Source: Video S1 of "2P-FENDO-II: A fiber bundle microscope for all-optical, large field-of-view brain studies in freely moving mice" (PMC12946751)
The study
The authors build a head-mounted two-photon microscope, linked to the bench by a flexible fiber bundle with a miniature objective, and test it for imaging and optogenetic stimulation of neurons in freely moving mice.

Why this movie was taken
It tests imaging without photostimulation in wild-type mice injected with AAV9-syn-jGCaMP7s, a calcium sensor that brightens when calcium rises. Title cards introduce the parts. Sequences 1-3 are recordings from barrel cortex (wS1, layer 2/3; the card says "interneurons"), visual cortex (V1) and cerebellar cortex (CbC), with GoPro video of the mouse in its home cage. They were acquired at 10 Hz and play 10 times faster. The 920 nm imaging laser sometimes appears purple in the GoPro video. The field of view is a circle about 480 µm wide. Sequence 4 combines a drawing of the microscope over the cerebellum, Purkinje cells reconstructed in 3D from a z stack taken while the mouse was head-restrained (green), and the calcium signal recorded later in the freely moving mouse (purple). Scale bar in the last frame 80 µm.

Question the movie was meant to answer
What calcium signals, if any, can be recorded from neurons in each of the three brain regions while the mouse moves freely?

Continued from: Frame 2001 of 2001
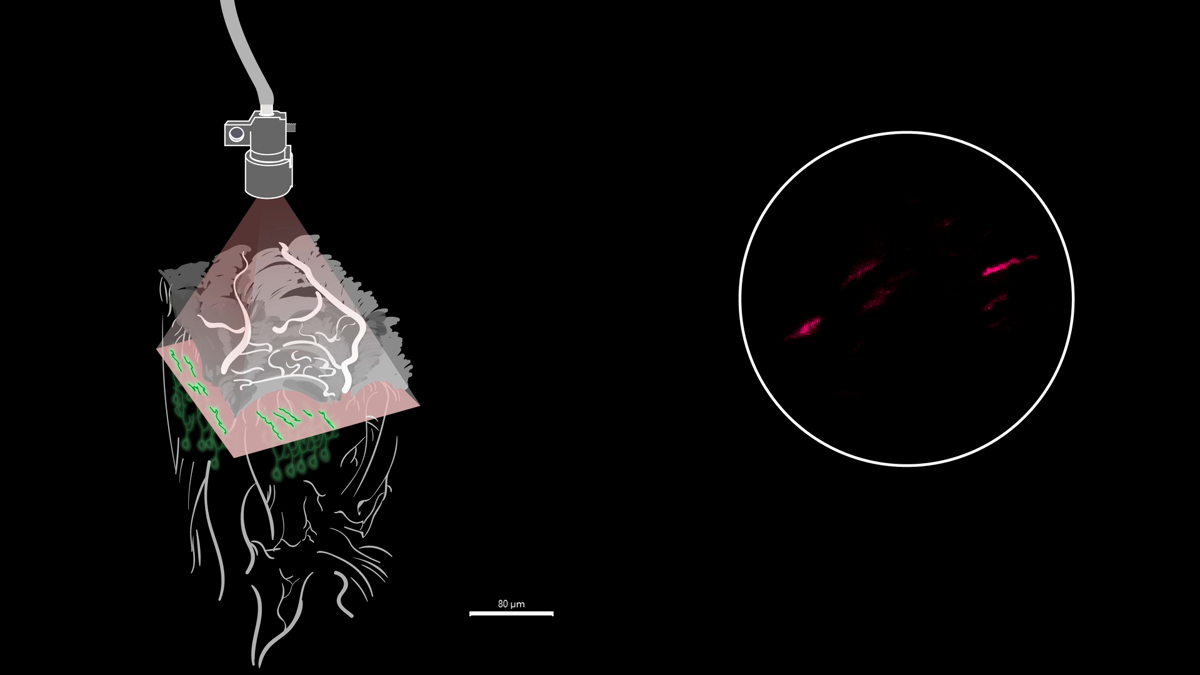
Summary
JGCaMP7s reports calcium entering neurons during spiking, so brightening follows bouts of activity, smoothed over about a second. In barrel cortex layer 2/3 (frames 76-501), scattered somata brightened and faded on different courses while the mouse roamed, with some shared rises in soma and neuropil signal. In V1 (576-1001), neighbouring somata again followed separate courses, and the active set kept changing.

In cerebellar cortex (1076-1276), the labelled structures were narrow parallel bands, as expected for Purkinje dendritic fans cut edge-on. A few flared separately, then most rose together several times (about 1201, 1241 and 1277) with lulls between, probably through climbing fibre-driven complex spikes with partly shared olivary timing. The head-restrained reconstruction (about 1533-1741) showed thin dendritic sheets over probable somata, in the same field turned and mirrored. The overlaid activity (about 1797-2001) fell largely on these fans. Much of it repeats the earlier cerebellar recording: about 1797-1857 at roughly twice the pace, and about 1965-2001 more slowly. The part between matches nothing shown before and is probably another stretch from the same animal.

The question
The movie answers this partly. It clearly shows that calcium signals can be recorded in all three regions during free movement: somatic transients in layer 2/3 of barrel cortex (frames 76-501) and V1 (576-1001), and dendritic signals in Purkinje cells (1076-1276). The overlay is not a fully independent second cerebellar recording; its main addition is that the live bands belong to fans mapped in depth. Different courses in nearby cells, with vessels, steadier somata or fans holding position to a few micrometres, argue against tissue movement as the main cause, although focus shifts may contribute.

It does not show which behaviour or sensory input drives the signals, how many spikes they represent, or whether the cortical cells are interneurons. Complex spikes are inferred. The scale bar in the reconstruction is about 1.6-1.8 times too small compared with the live recording of the same fans.

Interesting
1. A V1 neuron was silent on two visits to one end of the cage (about frames 857 and 949) and bright on a third (1001), having switched on between visits and stayed on at the opposite end. Heading, gaze or arousal may matter more than place. Confidence is low with three visits. Test: many visits with head and eye tracking, in light and complete darkness.

2. Purkinje fans changed partners, sometimes signalling together and sometimes alone (1076-1276, and the overlay stretch not seen before, about 1861-1961). Olivary coupling may vary with behavioural state. Confidence is moderate for changing partners, low for the cause, since jGCaMP7s is slow and adjoining cells may share a band. Test: faster sensor and imaging, sparse labelling, synchronised movement recording, and perturbation of olivary gap junctions.

3. Stack brightness predicted activity only loosely: fans bright in the stack tended to give larger rises (rank correlation about 0.6 over 29 regions), yet some nearly dark ones signalled as strongly. The latter may have been low in calcium under restraint, or only partly captured. Confidence is moderate for the loose match, low for a state effect. Test: co-express a calcium-independent marker and record identical cells and planes in both conditions.

